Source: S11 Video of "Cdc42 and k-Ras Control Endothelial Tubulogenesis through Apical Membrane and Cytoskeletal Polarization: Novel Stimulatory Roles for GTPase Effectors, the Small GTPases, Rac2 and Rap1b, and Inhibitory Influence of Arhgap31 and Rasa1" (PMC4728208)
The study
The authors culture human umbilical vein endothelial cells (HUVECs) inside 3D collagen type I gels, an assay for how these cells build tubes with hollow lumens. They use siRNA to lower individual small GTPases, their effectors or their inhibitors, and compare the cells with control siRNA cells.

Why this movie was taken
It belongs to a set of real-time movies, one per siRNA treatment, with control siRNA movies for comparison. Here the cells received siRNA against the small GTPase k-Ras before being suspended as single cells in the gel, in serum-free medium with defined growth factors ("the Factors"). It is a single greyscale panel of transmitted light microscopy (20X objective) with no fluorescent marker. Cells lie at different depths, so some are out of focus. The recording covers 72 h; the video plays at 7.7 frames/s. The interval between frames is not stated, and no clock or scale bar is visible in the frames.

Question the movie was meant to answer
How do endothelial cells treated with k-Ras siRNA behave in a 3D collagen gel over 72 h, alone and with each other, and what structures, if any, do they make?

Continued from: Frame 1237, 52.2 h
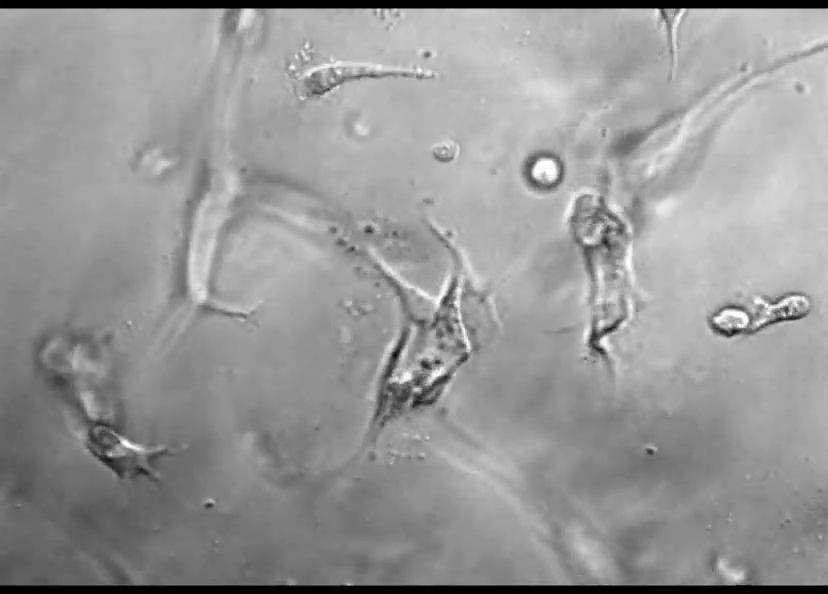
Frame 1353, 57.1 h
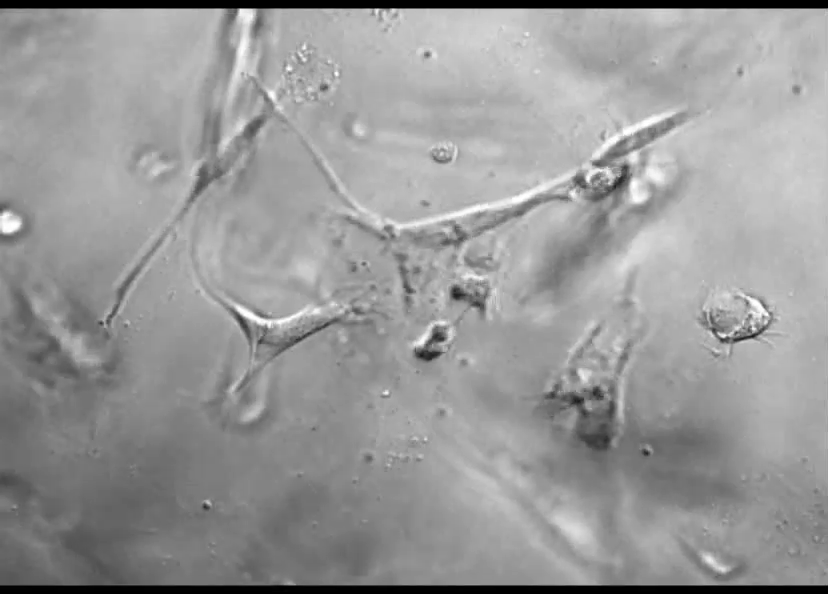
The endothelial cells exchange their old assemblies for a new one instead of maturing any of them. The bright round cell, which had rounded up apart, sprouts spikes from about 54.5 h; by 56.3 h a process from the central knot meets it, and the bridge thickens by 57.1 h as the elongated cell beyond appears to join. Cell body probably flows into this bridge, because the knot empties, leaving dense remnants that could be shed fragments or a dying cell. The bridge resembles a cord, with no definite lumen.

Other contacts come and go. The tailed cell leaves the fragment ring, touches the tip of the knot's long process at about 54.0–54.5 h and migrates past, but by about 57 h its rear meets that process again. The upper group's stout body moves on past the knot, carrying rounded clear compartments at 52.7–53.6 h that are squeezed shut as it shortens by 55.3 h. The two right-hand cells pack into one rounded body whose pale compartment could be a vacuole or an overlapping cell.

The possible upper-left tube weakens: its lower part thins to a strand as its tip becomes a spread, branched cell, while only its top keeps parallel borders. Motility under k-Ras siRNA still outlasts architecture.

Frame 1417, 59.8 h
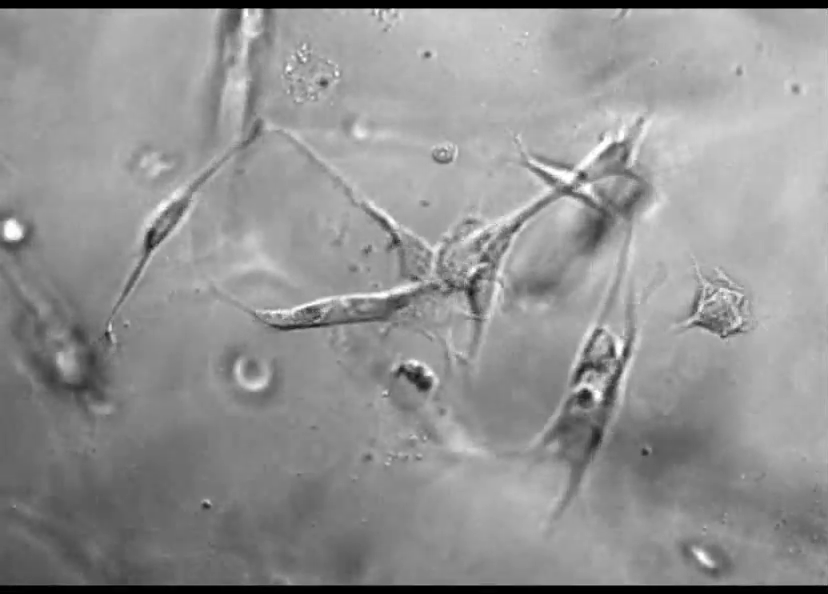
The central knot refills rather than emptying for good, and the bridge turns into the hub of a wider network. The three-pointed cell beside the knot polarises toward it, drops its rear prongs by about 58.5 h, and meets it as a rod by 59.8 h. Cell material gathers in the knot from 59.4 h, probably flowing back along the bridge. The tailed cell's rear stays attached to the knot's long process throughout, so not every contact fails quickly.

One dense remnant sharpens into a process from 58.0 h and links to the bridge by 58.9 h, so it belongs to living cells. The other develops a clear blister under a dark cap and stays inert, as a dying cell would.

The round cell on the bridge rounds up brightly, then elongates across it after 58.5 h. The lower-right cell, which is the stout body that came from the upper group, extends a long process toward the bridge's far end; its sharp-edged compartments have reopened by 57.5 h and could be vacuoles or overlapping cells. The packed right-hand body becomes spiky and loses its pale compartment, arguing against a lumen there. Recruitment continues under k-Ras siRNA, still without a defined tube.

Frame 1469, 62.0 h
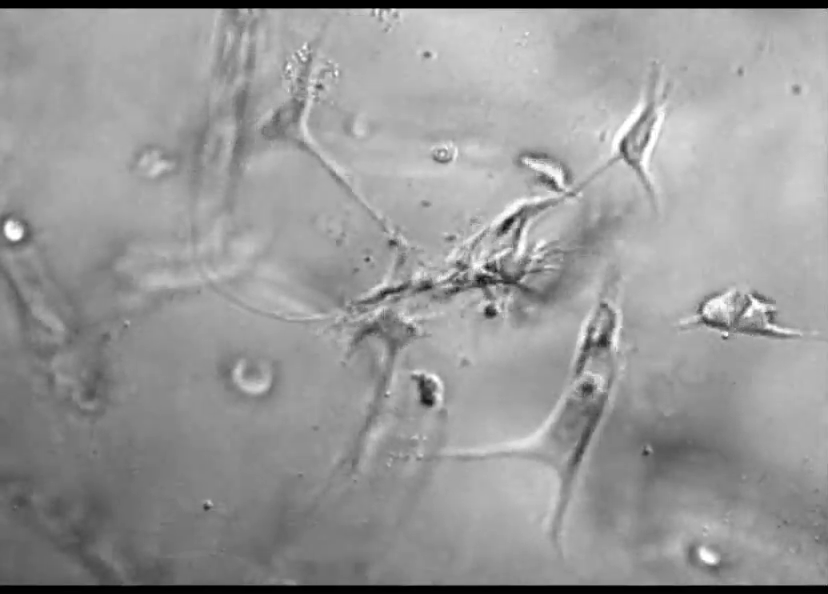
The central assembly condenses again while its outer links come under strain. By 60.5 h the arriving rod cell overlaps the knot's cells, and their broad sheet gathers into a ragged, spiky cord, probably through actomyosin contraction with new actin-driven spikes. By 61.3 h a long process reaches down from near the rod's base, and by 62.0 h a tuft of spikes fans from the cord's other end.

The bridge's far portion thins to a thread as its end cell compacts, while the cell crossing it rounds up at 61.3 h and is flattening again by 62.0 h. The lower-right cell withdraws its process from that region and strengthens a side process; its compartments shrink, which weakens the vacuole reading.

The upper-left migrating cell pulls in its leading process and repolarises upward, yet keeps a thin line to the knot. The packed right-hand body elongates, then shows two lobes, consistent with two cells remaining distinct. Under k-Ras siRNA, remodelling continues without a defined lumen.

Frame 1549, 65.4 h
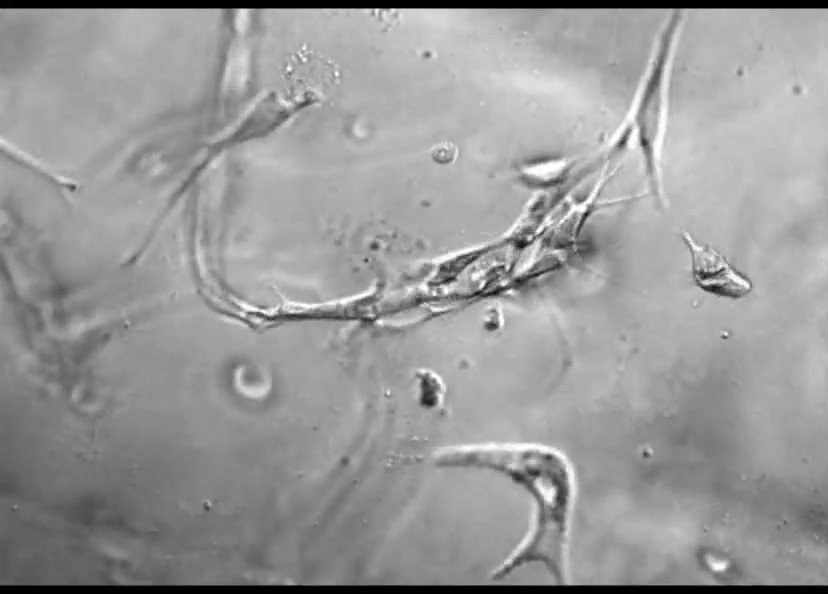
The endothelial assemblies now join into the longest continuous structure so far, after the knot condenses. The upper-left structure's thin curved extension to the knot thickens from about 63.2 h, and by 64.3 h its borders run into the cord, probably as cell bodies follow the leading process. At the other end, cord cells stretch toward the far end cell, whose thread-like link becomes a broad, multistranded one by 64.9 h. The curved stretch, only a strand at 57 h, now has parallel borders again, although a matrix tunnel or solid cord remains possible. The trunk's compartments still look like overlapping cells.

The upper-left migrating cell loses its line to the knot at about 62.7 h, ending a contact that had lasted some five hours. It gathers on the old fragment ring, then repolarises away. The knot's lower arm withdraws, leaving faint parallel lines that could be a collagen track.

The lower-right cell pulls in its upper end and becomes a two-armed body; its clear compartment lasts from 64.3 h, possibly a vacuole. The right-hand body briefly stretches into two lobes, then compacts, still isolated.

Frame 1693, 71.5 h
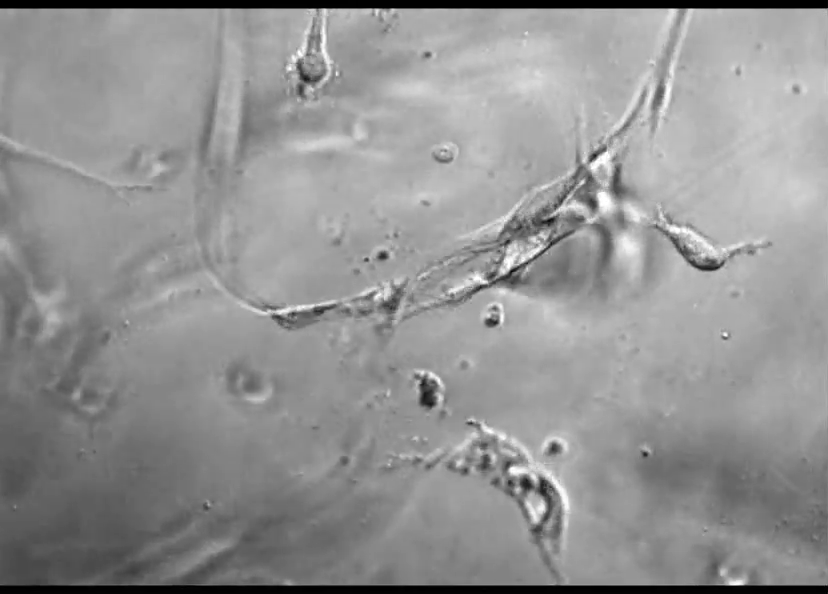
The endothelial cells near the end of the recording joined but without a demonstrable lumen. The cord draws out into a flatter band, and the side prong of its fork toward the upper-right arm shortens from about 69.5 h but is still present at 71.5 h. At its other end, branched spikes probe outward at 67.4–68.5 h but retract by 70.5 h. The curved link to the upper-left structure then fades to a thin line while that structure's upper part keeps its borders: cells probably withdrew from the curve, perhaps leaving a matrix tunnel. The gaps between the cord's strands remain ambiguous.

One arm of the lower-right cell turns from smooth to beaded within about 15 minutes at 65.7 h and stays so, which suggests injury or early death, although the cell keeps fine spikes. Its clear compartment persists, but a vacuole in a failing cell is not a tube lumen.

The upper-left migrating cell extends a long process until 69.5 h, then returns to the fragment ring. The isolated right-hand body is recruited twice without staying: its process reaches the side prong at 66.5–67.3 h, it rounds up by 67.8 h, then it repolarises and meets the cord again at about 70.7–71.4 h. Under k-Ras siRNA, motility and contact thus outlast stable tube architecture.

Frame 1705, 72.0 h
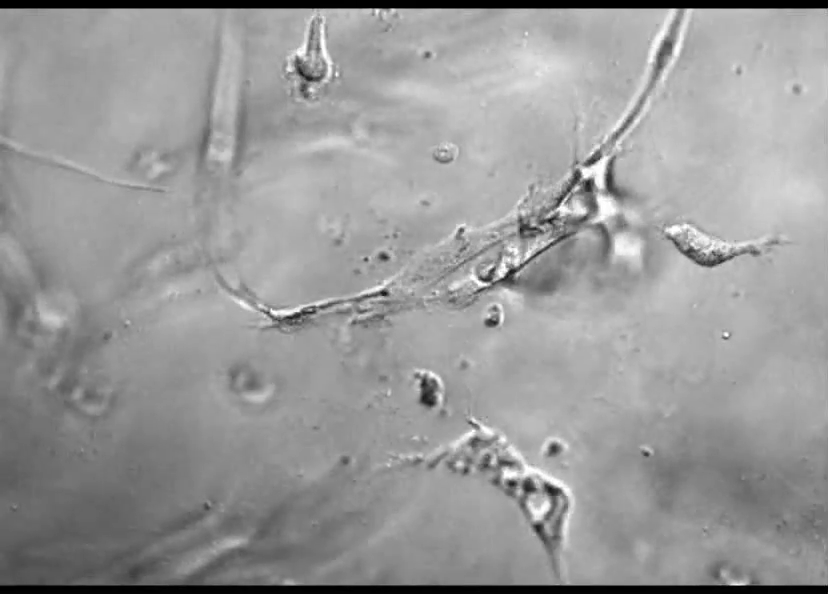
The endothelial cells are still exchanging contacts and shape when the recording ends, with no settled tube. The cord's middle spreads: granular, sheet-like cytoplasm occupies the space between its strands by 71.8 h, which favours flattened, overlapping cells over a lumen there. A small oval compartment appears in the lower strand at 71.7 h and persists, but it is too new to distinguish a vacuole from a rounding cell body.

The side prong of the fork, still present at 71.7 h, is gone by 71.9 h, so the upper-right arm becomes a single smooth, parallel-bordered link, tube-like in outline but equally a stretched cell; a small focus shift may contribute. The curved link toward the upper-left structure fades further.

The isolated right-hand cell blunts the end facing the cord, leaves a gap there and extends the opposite process, so its second contact is not kept. The beaded lower-right cell becomes more angular around its clear compartment, so it may still be under tension. Motility thus persists under k-Ras siRNA, but stable lumens are not demonstrated.

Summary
Single endothelial cells in collagen I must adhere, protrude, invade and recognise neighbours, then open and hold a lumen. Under k-Ras siRNA, the early steps proceed. Rounded, spiky cells (0 h) polarise by 3.2 h, migrate by 7.3 h, and join into a branched multicellular cord by 9.8 h. The cord recruits further cells, captures a round neighbour at 19.9 h, and joins the upper group from 28.6 h.

Building on this is where the cells fall short. Two brief contacts with the upper group fail (about 18–19 h and 22.3–23.2 h), and the third breaks by 34.8 h as one cell reverses polarity. Clusters contract at about 41–44 h, re-protrude by 52.2 h, and build a new bridge and hub at 56.3–59.8 h. The longest assembly, at 65.4 h, thins at one end by 71.5 h. Clear compartments in the cord appear repeatedly (about 12, 20, 40 and 49 h) but vanish within hours; those in single cells or small groups last longer. Actin-driven protrusion and actomyosin traction probably drive both assembly and breakup. At 72.0 h the cells form a flattened, partly sheet-like cord.

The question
Most cells treated with k-Ras siRNA survive, send out processes, migrate, and repeatedly join and separate. They make branched cords and bridges (17.2, 32.6, 59.8 and 72.0 h) but no demonstrable, lasting lumen. The tube-like candidates are the parallel-bordered arm at 32.6 h, lost by 34.8 h; the out-of-focus upper-left structure, persistent from about 43 h; and the smooth upper-right link at 72.0 h. Each could be a cord, a stretched cell or a matrix tunnel.

The two control siRNA movies differ mainly in what accumulates. Their cells also move constantly and lose arms, as when one long cord thins to a thread and parts at about 23–25 h, but each builds a broad, many-stranded trunk or hub that remodels yet lasts from about 40–43 h to 72 h. As 12-h averages, the largest connected in-focus structure grows from 2 to 13% of the field in one control and from 7 to 20%, then 16%, in the other. Here it reaches 9%, falls to 5% at 36–48 h, and recovers to about 10%. Cell-occupied area overlaps itself 4 h later to a similar degree in all three (0.55–0.77), so overall turnover does not separate them.

This fits a defect in building and keeping tubes more than in motility. Later work with this assay lists k-Ras among the GTPases that control lumen formation through vacuole trafficking and fusion (PMC7307772). One field per movie and unmeasured knockdown leave the strength of the effect open, and thin lumens are hard to prove in transmitted light even in the controls.

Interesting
1. Contacts form readily but often fail, after about an hour at 18–19 h and 22.3–23.2 h, six hours at 28.6–34.8 h, and five hours at 57–62.7 h. Control cords also break, so breakage alone is not a k-Ras effect; the failure to accumulate may be. Junctions may mature poorly, or cells may lack a shared lumen to hold them together. I am confident of the breakage, not of the cause. Test: compare contact lifetimes with control siRNA over many fields, image VE-cadherin and active RhoA, and try mild ROCK inhibition.

2. Compartments behave in two ways. Those in the cord appear and vanish as cells rearrange, and I favour overlap there with moderate confidence. Others stay with one cell or small group: the lower-left round cell's pale centre, seen on and off from about 16 to 40 h, and the compartments in the upper group's body, which persist at 43.8–49 h and reappear after it shortens. These could be vacuoles that form but do not fuse into a shared lumen, or nuclei and overlaps. Test: fluid-phase dye with membrane and apical markers (podocalyxin) by confocal imaging, and rescue with siRNA-resistant k-Ras.

3. Cells may reuse old paths. A cell withdrew at about 9.7 h and left a ring of fragments; another process reached the ring at about 21 h, and one migrating cell came to it at about 27–30, 42–53 and 62–72 h. Faint parallel lines also remain where the knot's lower arm withdrew (65.4 h). Tunnels, aligned collagen or adhesive remnants could guide such returns, or they may be chance. Confidence is low. Test: collagen reflection imaging with labelled cells, with and without MT1-MMP inhibition, asking whether cells re-enter old tracks more often than random positions.

